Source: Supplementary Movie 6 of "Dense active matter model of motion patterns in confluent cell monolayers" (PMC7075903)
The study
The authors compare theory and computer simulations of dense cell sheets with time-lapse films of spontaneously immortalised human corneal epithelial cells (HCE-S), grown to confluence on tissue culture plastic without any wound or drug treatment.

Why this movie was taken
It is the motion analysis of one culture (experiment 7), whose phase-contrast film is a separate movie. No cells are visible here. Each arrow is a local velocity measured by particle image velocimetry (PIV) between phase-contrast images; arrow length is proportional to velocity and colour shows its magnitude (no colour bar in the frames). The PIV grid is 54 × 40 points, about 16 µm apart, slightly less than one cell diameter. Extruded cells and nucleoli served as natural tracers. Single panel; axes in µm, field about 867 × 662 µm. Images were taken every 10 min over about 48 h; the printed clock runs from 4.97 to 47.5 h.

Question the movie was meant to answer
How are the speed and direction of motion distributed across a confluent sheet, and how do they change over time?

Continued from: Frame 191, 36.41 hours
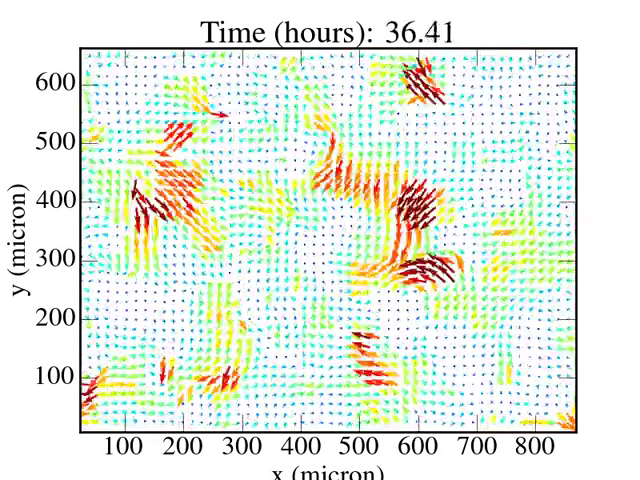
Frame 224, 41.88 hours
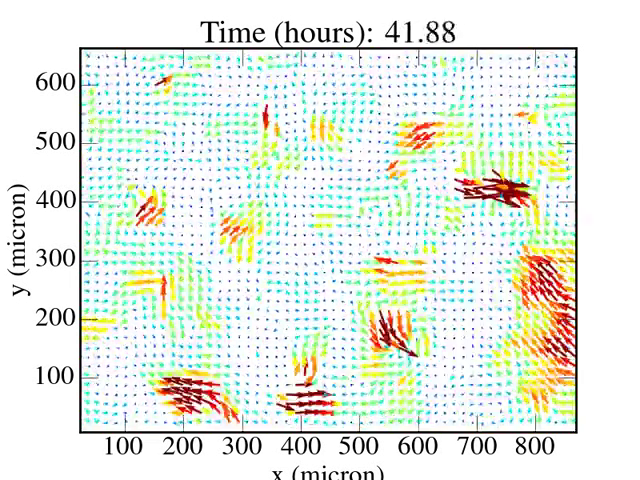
The sheet soon loses its long central flow, then concentrates its most coordinated motion along the right flank while most other cells stay slow between short bursts. The chain and its junction are gone by 37.4 h, so any compression I inferred there did not last. Cells in the right half then move in scattered directions, with a notable up-right group at 38.9–39.2 h, but by 40.1 h cells in much the same region run up-left and left. That reversal probably reflects new polarity alignment, perhaps aided by elastic recoil.

On the right flank, up-left motion spreads at 41.0 h and holds almost the same heading in every interval to 41.9 h, when the group is over 200 µm long and reaches the field edge, so its full size is unknown. Shared polarity, or sustained pulling from beyond the field, has therefore lasted here for nearly an hour. Along the bottom, two groups move apart, probably stretching the slower cells between them. Overlapping, clashing arrows above the flank group lie by clumps of already extruded cells in the companion phase-contrast film, and could mark those loose cells shifting as much as contraction in the sheet.

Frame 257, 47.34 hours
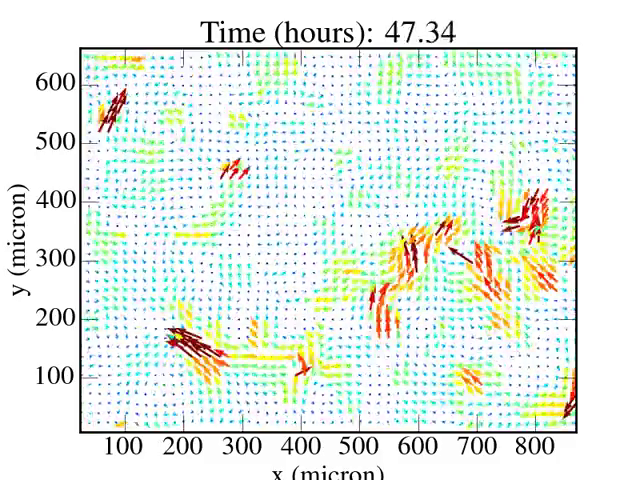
The sheet stays mobile to near the end of filming, renewing coordinated flow in its right half while most other cells remain slow. The up-left flank group holds to about 42.4 h, then gives way to an uneven leftward chain over 300 µm long, which is still recognisable at 43.7 h. By 44.7 h fast groups run mainly upward from the lower centre toward the upper right. At 45.0 h two groups toward the upper right rush at each other at about 20 µm/h, making the strongest burst of these hours. It lasts one interval, and new bright, rounded material appears there in the companion phase-contrast film, so contraction with extrusion probably drew both sides in.

Upward motion in the same region brackets that event and recurs to 46.5 h, bending left at 45.5 h and forming a compact, fast group at 46.3 h. Recurring headings suggest polarity that outlasts each burst and turns gradually.

At 47.3 h an up-right chain and an up-left group head toward each other. Slow cells between and ahead of them are probably compressed, though local contraction could draw both inward. The clashing arrows above the old flank group had gone by 42.7 h, fitting a brief event. No lasting arrest by crowding appears.

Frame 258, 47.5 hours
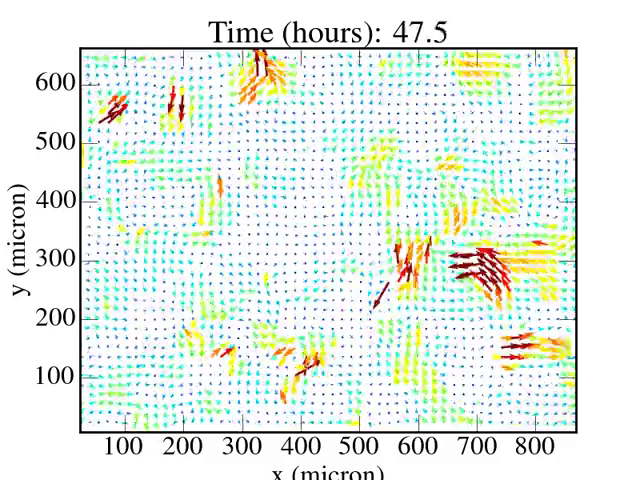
The sheet is still renewing its bursts as the film ends. In ten minutes the up-left group on the right speeds up and turns left at its front, while more cells behind it, toward the right edge, now move left into its base. The heading turned as speed rose, consistent with shared polarity realigning, though junctional pulling or crowding could also bend it.

The up-right chain loses its lower rear and its upper front, leaving a compact group that moves mainly upward. Because that group does not turn toward the leftward one, a contraction between them drawing both inward now looks less likely. The slower cells ahead of the leftward front are probably being compressed.

Below, a new rightward burst about 100 µm long starts opposite the leftward flow, so slow cells between are probably sheared. The fast up-left group at lower left has died and a new upward one reaches the top edge. After about two days, motion remains local, intermittent and without one sheet-wide heading.

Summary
In a confluent corneal epithelial sheet with no wound to guide it, each cell probably crawls along a slowly drifting polarity, while cadherin junctions and crowding share the resulting strain. Chance alignment, mechanically reinforced, could then produce temporary flows. The arrows show only velocities; the companion phase-contrast film of the same cells adds one visible local trigger, extrusion.

At 4.97 h the sheet was mostly quiet, with groups 50–100 µm across. It sped up steadily to large bursts at 14.6–16.7 h, briefly joining into a bent flow 400–500 µm long at 15.7 h. Speed fell by about a fifth near 17–20 h, then rose again near 22.5 h. A right-hand flow kept a downward component from about 21.35 to 25 h while turning gradually. From about 30 h activity settled at a lower, nearly constant level, with local flows still forming to 47.5 h. Sharp convergences were mostly brief, and many coincided with cells rounding up and leaving the sheet.

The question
The movie answers this largely for one culture. Speed is very uneven: at any time most cells are slow and a minority move fast in coherent groups. Recomputed from the phase-contrast film, mean speed is about 4 µm/h at 5 h, 12 µm/h at 15 h and 8 µm/h after 35 h; fast groups reach 18–27 µm/h, only 3–5 µm per ten minutes. Velocities stay correlated over about 40 µm early, 140 µm at 15 h and 70 µm later. At a fixed place, velocity correlation falls to about 0.6 after ten minutes, 0.2 after an hour and near zero after two hours or more; the right-hand flow, breaking up at 25.49 h, was the longest-lived. Separate groups differ in heading. The field does carry a weak net motion, upward near 15 h and downward at 19–25 h, which could be large-scale flow or partly stage drift.

The plot is flipped top to bottom relative to the phase-contrast film. Edges cut off some flows, and isolated long arrows may be errors.

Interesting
1. *Converging flow goes with extrusion.* Across the film, at about 350 sharp convergences the area of bright, rounded cells rose by nearly 5 percentage points, mostly in the same ten minutes, against 0.3 at random or diverging sites (clear cases at 14.6 and 28.1 h). Bright area grew from about 3% to 17% of the field. Neighbours may pull in to close the site, or compression may expel cells. High confidence in the association, low in which comes first, since rounding cells also add inward arrows. Test: label actin and myosin, image faster, and block extrusion or kill single cells by laser.

2. *Heading can outlast speed.* The right-hand downward component lasted nearly four hours, and the left stream filled some 300 µm by 22.2 h with cells already drifting that way. After half an hour, direction correlated at about 0.3–0.4 and speed at about 0.15–0.2. Polarity may store direction while traction pulses. Moderate confidence, since imposed neighbour strain could do the same. Test: image a Rac activity or front–rear polarity reporter alongside traction, and locally inhibit Rac by light.

3. *Activity rises threefold, then partly falls.* Early quiet may reflect recovery from handling. Later slowing may reflect medium depletion or crowding, although many cells leave the sheet and those remaining look larger, which argues against simple crowding. Good confidence in the trend, low in the cause, from one field. Test: repeat across cultures, count nuclei, block division, and refresh medium with a mock-handled control.

